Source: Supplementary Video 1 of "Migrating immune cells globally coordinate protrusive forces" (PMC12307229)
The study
The authors film mouse dendritic cells, derived from immortalized blood progenitor cells and matured with LPS, as they migrate through environments of different density and stiffness. They ask how the cells arrange their internal organelles and actin, and how they apply force to their surroundings.

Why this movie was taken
It is part of a test of the role of substrate adhesion, using cells lacking talin 1, which were made by CRISPR-Cas9. Controls received a non-targeting guide RNA. Cells are embedded in collagen I gels overlaid with the chemokine CCL19 to induce directional migration. Imaging is low-magnification brightfield, with no fluorescent marker. There are four panels: left, control (Tln1+/+, labelled TLN Ctrl); right, knockout (Tln1−/−, labelled TLN-/-); top, 1.7 mg/ml collagen; bottom, 3.5 mg/ml collagen. The printed clock runs from 0 to 360 min. Scale bar 100 µm. The frames do not mark the direction of the chemokine gradient.

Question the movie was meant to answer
How do dendritic cells with and without talin 1 move in collagen gels of lower and higher density?

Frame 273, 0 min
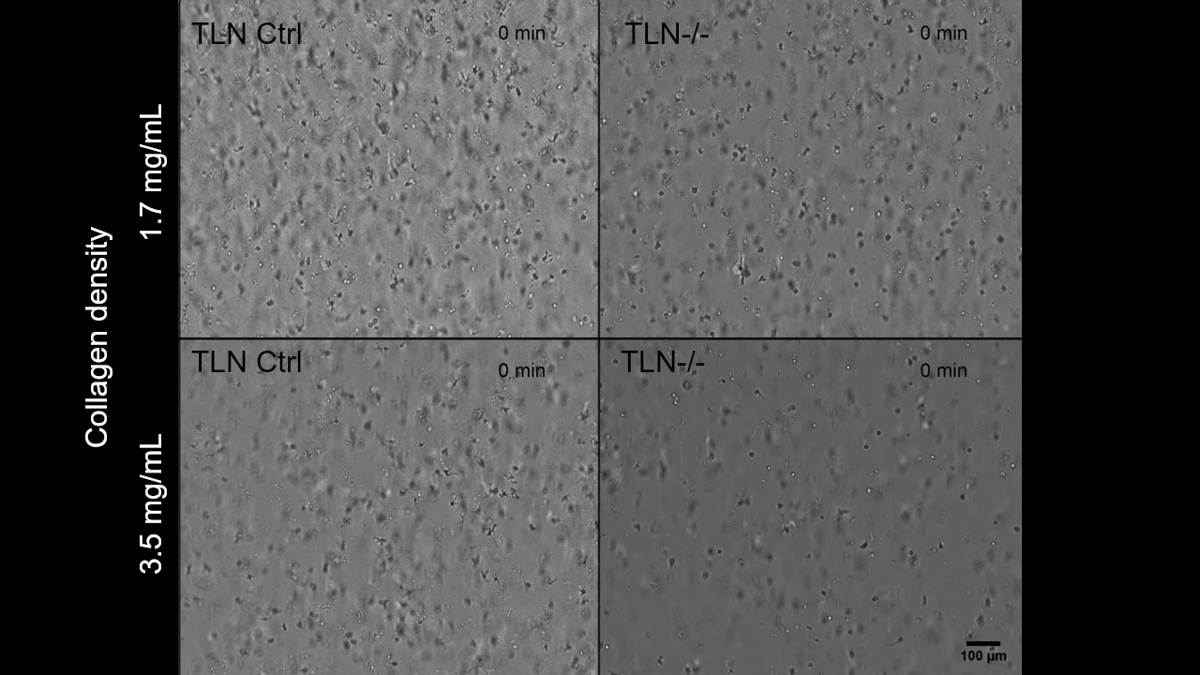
Mature dendritic cells are suspended throughout a three-dimensional collagen I mesh, the kind of fibrous space they cross in tissue on the way to lymph nodes. LPS maturation normally raises CCR7, the receptor for CCL19, and the chemokine then biases actin polymerization toward a leading edge while myosin II contracts the cell body and rear. Talin 1 activates integrins and ties them to actin, so losing it should cripple integrin-based grip. Earlier work showed that dendritic cells can cross 3D collagen without integrins, by pushing protrusions through pores and squeezing the body after them. Denser collagen generally has smaller pores, making passage of the nucleus harder, so the experiment asks whether adhesion becomes important when the mesh tightens.

At the start, cells of both genotypes lie scattered at many depths, some sharp and others blurred out of focus. Many control cells are already elongated or branched in both gels, so they are extending protrusions into the mesh. Talin-deficient cells include protrusive forms too, though many look compact, which could reflect rounding or simply focus. The dense-gel knockout field holds the fewest visible cells, so comparisons should rest on individual paths rather than on cell counts. One frame cannot show speed or direction.

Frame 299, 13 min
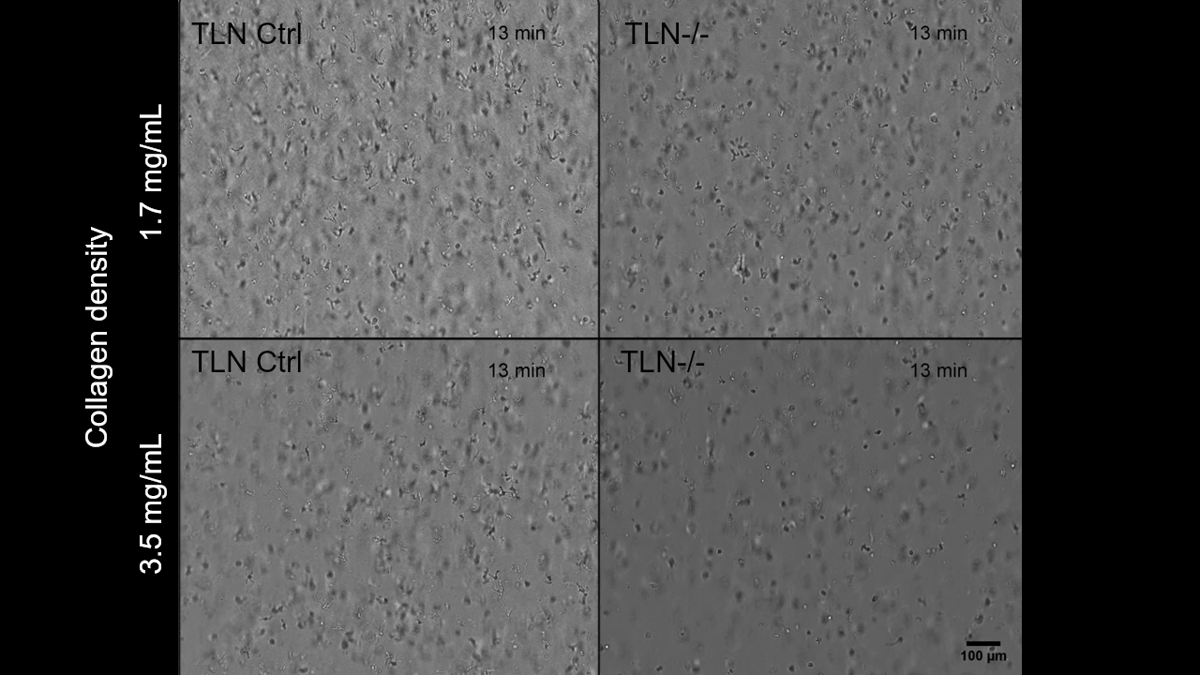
Dendritic cells of both genotypes in the loose gel are polarizing and starting to crawl the same way. Many change within 13 minutes from compact or irregularly branched forms into longer, slimmer ones lying along a common axis, and they advance along it toward the upper edge of each field at about 0.4 to 0.5 µm/min on average. Most cells that shift clearly go that way, so the upper end is the leading end. CCL19 sensed through CCR7 probably biases actin assembly there while myosin II pulls in the rest, though the frames do not mark the gradient. Because pores in a loose mesh are wide, a cell can probably stretch through one without first having to force its nucleus past a tight constriction.

Talin-deficient cells set off as fast as controls here, so neither protrusion nor early travel requires talin. In the dense gel, controls extend and rearrange short processes and several compact knockout cells hold both shape and place; neither genotype advances much yet (0.1 µm/min or less). Thirteen minutes is too short to tell slow starters from stalled or unhealthy cells.

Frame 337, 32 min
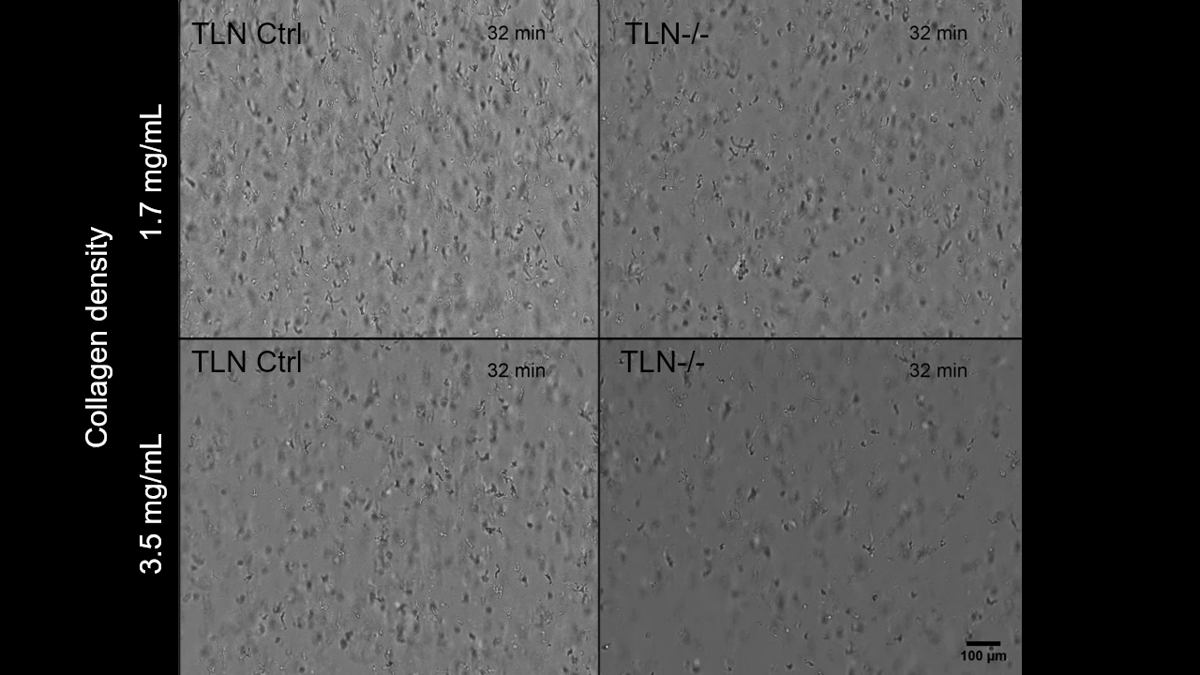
Talin-deficient cells in the dense gel are now polarizing too. Several that looked compact at 13 minutes have given way to elongated or forked forms with thin processes, which weakens the idea that this population was simply stalled or unhealthy. Without the talin link between integrins and actin, these cells probably push actin-rich protrusions into the pores and brace against the surrounding fibres. The bodies are only beginning to follow: in the dense gel both genotypes creep along the common axis at about 0.15 µm/min, roughly a quarter of the loose-gel rate, as expected if passing the nucleus through narrow pores is the slow step.

In the loose gel, controls stay mostly slender and advance toward the upper edge at about 0.6 µm/min, and knockouts keep pace with them. A branched group of knockouts meanwhile redraws itself into a curved array. Nearly every cell that clearly moves heads the same way, which fits guidance by CCL19. At this stage collagen density, and not talin, sets how far a cell gets.

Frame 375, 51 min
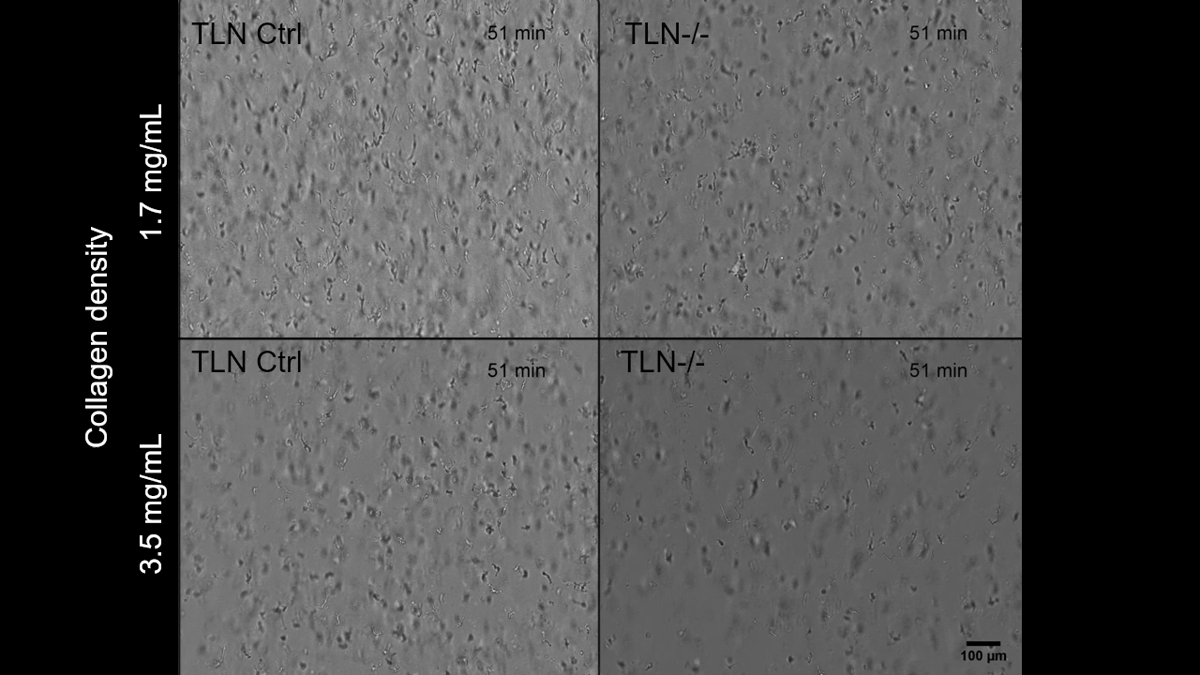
Dendritic cells in all four gels are picking up speed toward the same, upper edge of their fields. Loose-gel controls now advance at about 0.7 µm/min and loose-gel knockouts at about 0.9, while dense-gel cells of both genotypes have begun to move forward too. A gradual start would fit a CCL19 gradient still building; in other collagen assays such gradients took two to three hours to settle (PMC9234131).

Within that advance, control cells in the loose gel probably choose between competing protrusions. A branched group near the middle of their field keeps its forks for about ten minutes, then redraws into longer, curved forms by 51 minutes. In other work, dendritic cells probe several pores at once, use the nucleus to gauge pore size, and retract losing branches through microtubule loss and RhoA-driven myosin contraction; those steps are not visible here.

Talin-deficient cells in the same gel keep reorganizing: the curved array has broken into a looser cluster, while a clump below it holds its place, so the field itself has not drifted. In the dense gel, several cells of each genotype change their processes near their 32-minute positions. Slow passage there is therefore shared, as expected of small pores.

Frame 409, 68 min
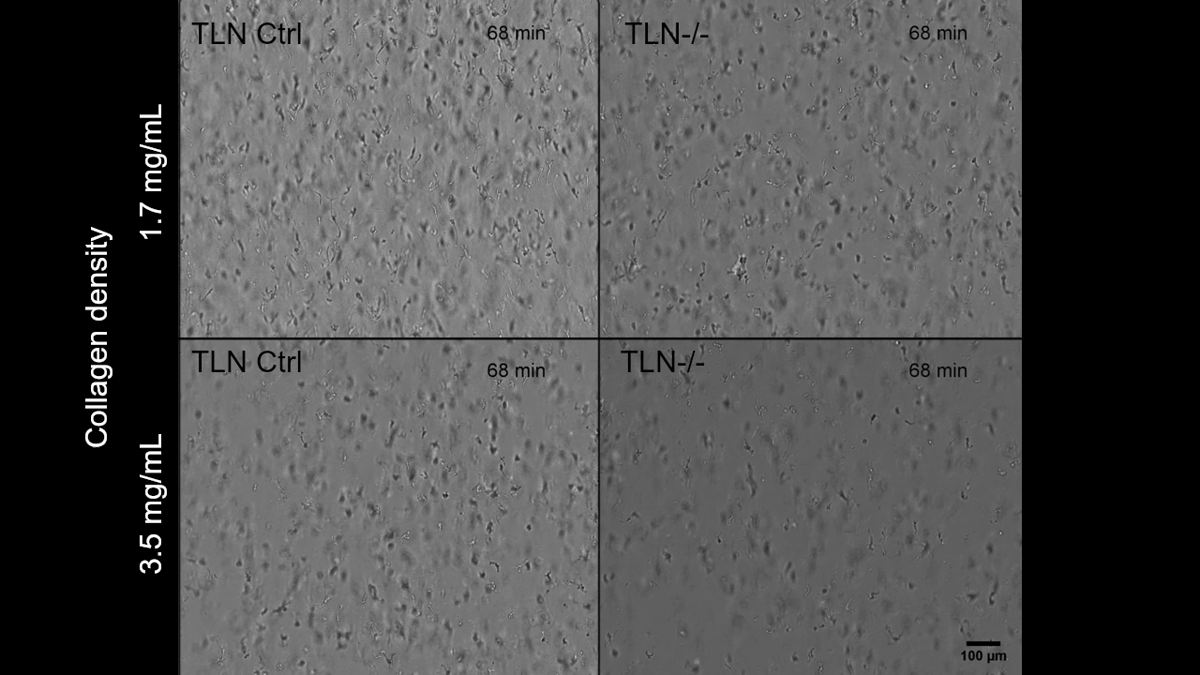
Talin-deficient cells in the dense gel are advancing slowly but no less than controls. On average both genotypes creep toward the upper edge at about 0.3 to 0.4 µm/min, less than half the loose-gel rate, and only about a quarter shift by more than 10 µm in ten minutes. Several recognisable knockout cells therefore stay within roughly a cell length of their 51-minute positions, and one near the middle of the field becomes longer and forked without leaving its place. Actin-driven protrusion continues, while bringing the cell body and nucleus forward is probably the slow step. Because controls are just as slow, tight pores explain this better than lost grip.

In the loose gel, controls advance at about 0.8 µm/min and knockouts at about 0.9, almost all toward the same edge. The long forked control group keeps its form until about 56 minutes, then resolves into shorter, more separate bodies by 68 minutes, as expected if cells retract branches and move on at different rates. A curved form beside it remains, so wide pores do not keep every control cell moving. Loose-gel knockout cells stream past and rearrange around the persistent clump.

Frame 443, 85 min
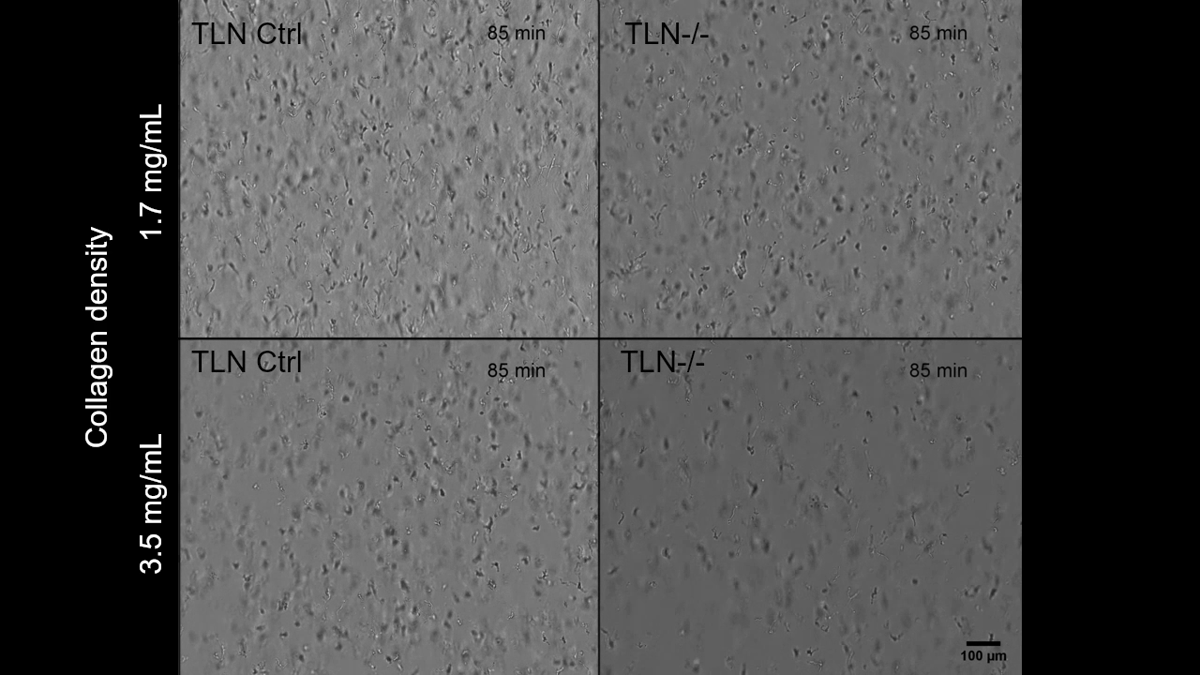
Dense collagen is slowing both genotypes alike. Talin-deficient cells and controls there advance toward the upper edge at about 0.4 µm/min, half the loose-gel rate, so loss of the talin link has not removed traction. Some individuals nevertheless stay behind. A talin-deficient cell near the middle of the field draws in its long front arm and is a short fork by 85 minutes, still in its 68-minute position, and the branched cell to its right changes outline. Protrusion in these cells is evidently intact, so their limit probably lies in getting the nucleus through a pore, or in finding a passable pore at all.

In the loose gel, controls and knockouts both move at about 0.8 µm/min, with over nine in ten of the clearly moving cells heading the same way. That travel is why control cells turn over their shapes and neighbours faster: the curved form that had persisted is no longer recognisable, and a crowded patch lower in the field stays populated while its members rearrange. Loose-gel knockout cells also loosen their arc and move past the fixed clump.

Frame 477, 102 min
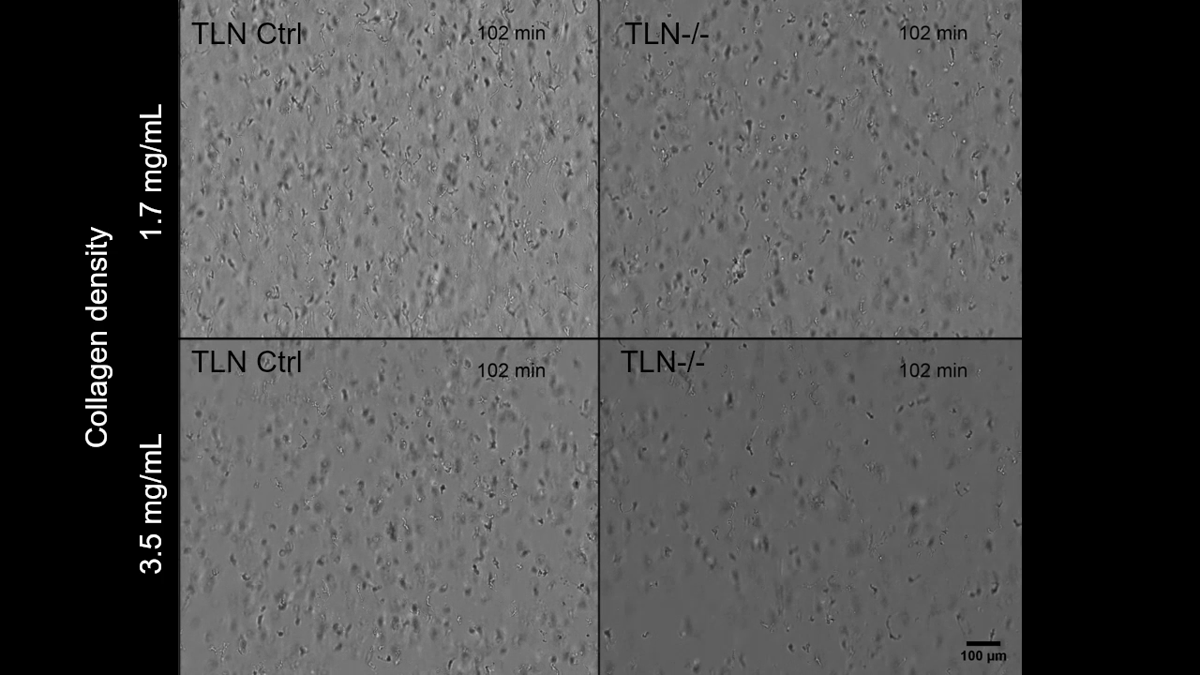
Dendritic cells are now streaming steadily along one direction, fastest where the mesh is loose. Loose-gel controls advance at about 1.0 µm/min and knockouts at about 0.9, and in both about 95% of the clearly moving cells head toward the upper edge. Control cells exchange neighbours as they go: the crowded patch low in their field thins over these 17 minutes, while a compact, grainy group takes shape nearby from about 94 minutes and is still there at 102. Travel probably accounts for most of the thinning, with some cells passing above or below the focal plane.

In the dense gel, both genotypes advance at about 0.4 µm/min, so the tighter mesh costs them a similar share of their speed. The forked talin-deficient cell near the middle of the field does not get away: it withdraws its arms and by about 94 minutes is a rounded body in the same spot, as if its fronts found no passable pore. Other knockout cells lower in the field also remain close to their 85-minute positions, as do some dense-gel controls. Loose-gel knockout cells still rearrange around the stationary clump.

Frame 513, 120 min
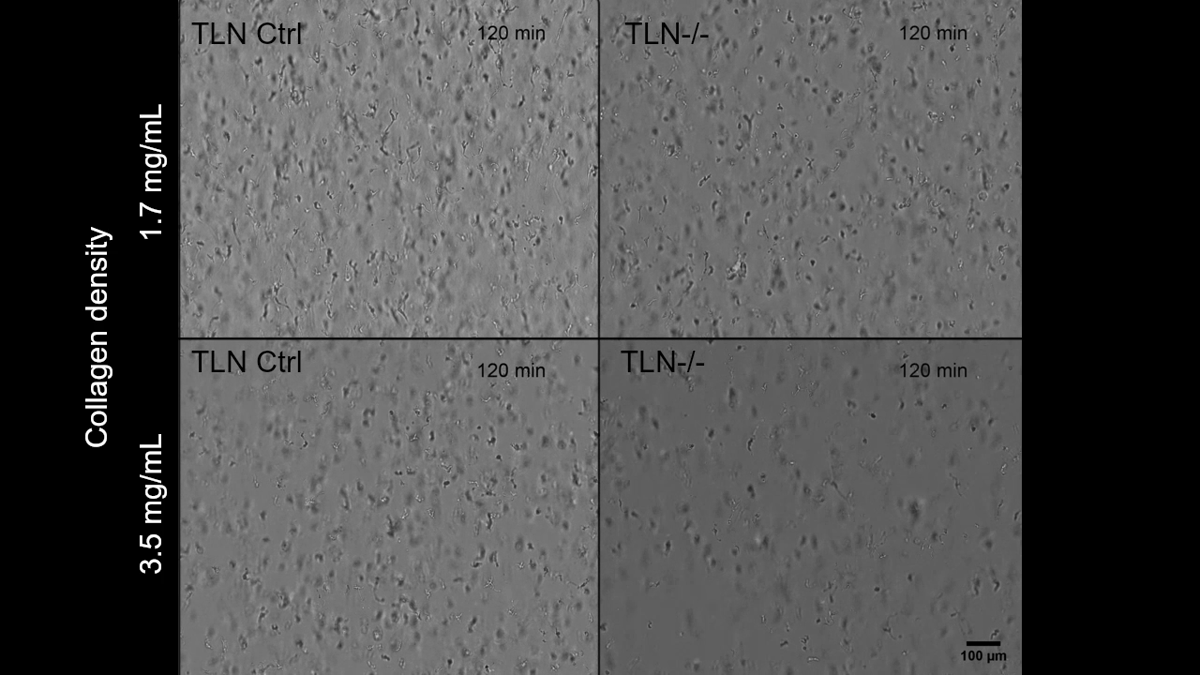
Control cells in the loose gel are forming and dissolving close contacts within minutes while the whole population keeps advancing. The compact, grainy group low in their field breaks up between about 105 and 114 minutes, while slender, obliquely lying cells become prominent nearby and another tight group appears higher up by 111 minutes and persists. Such brief gatherings probably arise when cells travelling the same way meet along shared pores and then separate, although some members may simply leave the focal plane. The cells stay elongated and go on heading toward the upper edge at about 1.0 µm/min, so their polarity survives these encounters.

Loose-gel knockout cells move the same way at about 0.9 µm/min around the stationary clump, which itself may be entangled or unhealthy cells rather than evidence of a talin defect. In the dense gel, both genotypes advance at about 0.4 µm/min. Several talin-deficient cells near the lower edge and right side remain within about a cell length of their 102-minute positions, and a central dense-gel control group also stays put. Because the lag is shared, confinement explains the slow passage better than lost adhesion.

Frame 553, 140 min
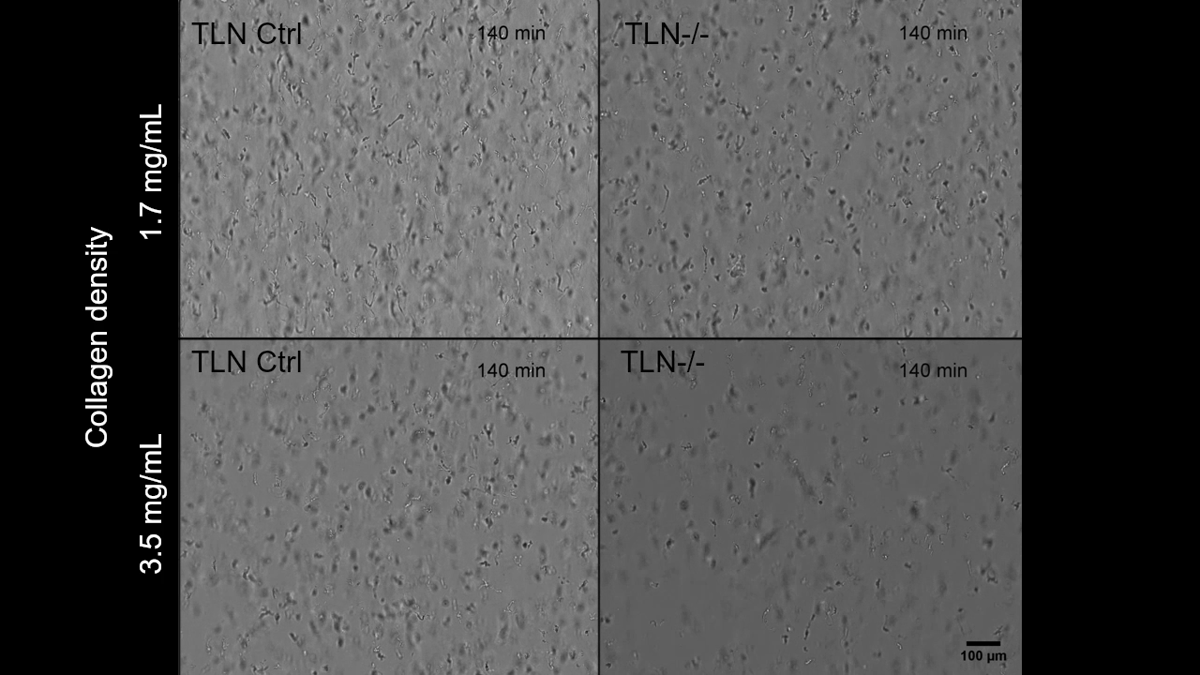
Talin-deficient cells in the dense gel are lining up in files as they advance. From about 134 minutes a long, oblique streak appears near the middle of their field and is still there at 140, while two beaded lines of dark bodies stand out near the lower edge, close to the direction of travel. The streak is longer than the 100 µm scale bar and slightly out of focus, so it is probably several cells in file along one track, or a cell whose front has advanced while its nucleus lags. Sharing a track would spare followers the work of opening pores. These cells move toward the upper edge at about 0.5 µm/min, no slower than dense-gel controls at 0.3, so talin loss does not prevent progress in a tight mesh. Several neighbours still hold their places, as does a branched dense-gel control right of centre.

In the loose gel, controls and knockouts both advance at about 0.9 µm/min. One oblique control cell draws out from a forked form into a long, thin one while barely moving, so intact talin and wide pores do not guarantee travel for every cell. Loose-gel knockout cells rearrange beside their fixed clump, with a forked form higher up gone by 140 minutes.

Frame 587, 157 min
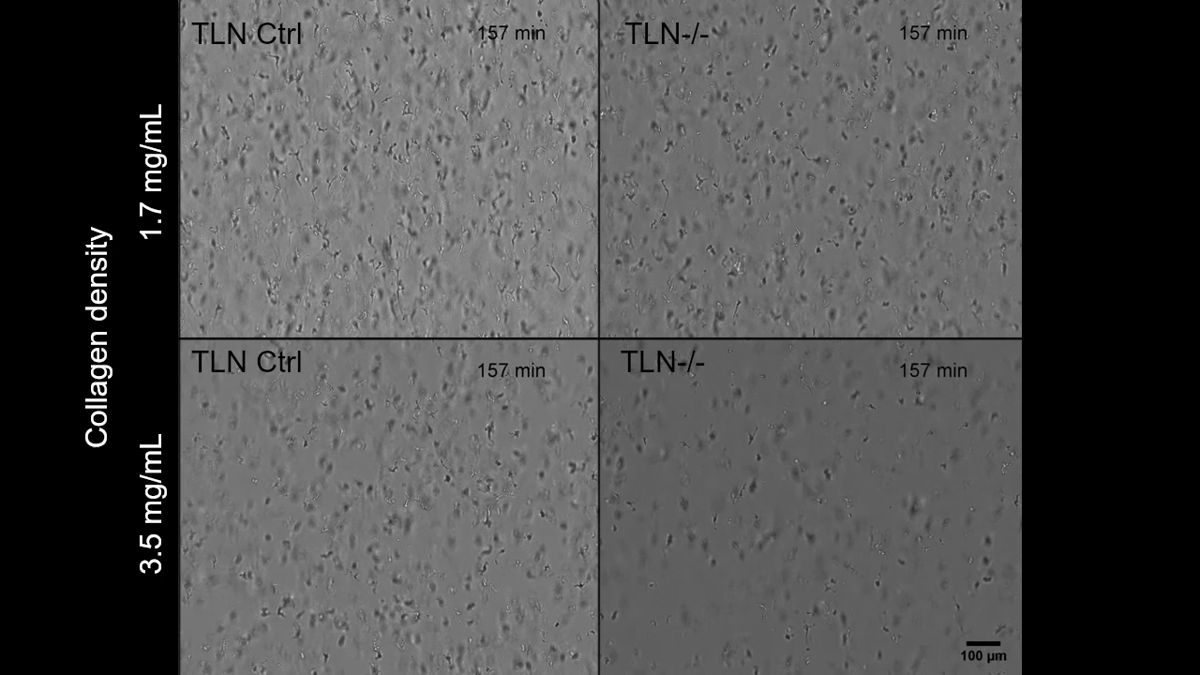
Talin-deficient cells in the dense gel have partly undone their long file. The oblique streak near the middle of their field persists for much of this interval, but by 157 minutes shorter, more separate bodies occupy that region. This favours several cells in file along one track over a single cell with a lagging rear, although contraction or a change of focus could look similar. The lines near the lower edge are also less distinct. The dense-gel populations keep creeping toward the upper edge at about 0.3 to 0.4 µm/min in both genotypes, with a minority of knockouts and the branched control right of centre holding their places, so tight pores slow both alike.

In the loose gel, controls advance at about 1.0 µm/min and knockouts at about 0.8. One hooked control cell low on the right unbends into a long, sinuous form while staying almost in place; it is probably threading a winding path between fibres, its body not yet following. The thin oblique control cell higher up is lost around 150 minutes. Loose-gel knockout cells keep reshaping as they travel, one slender cell becoming forked, while the clump persists.

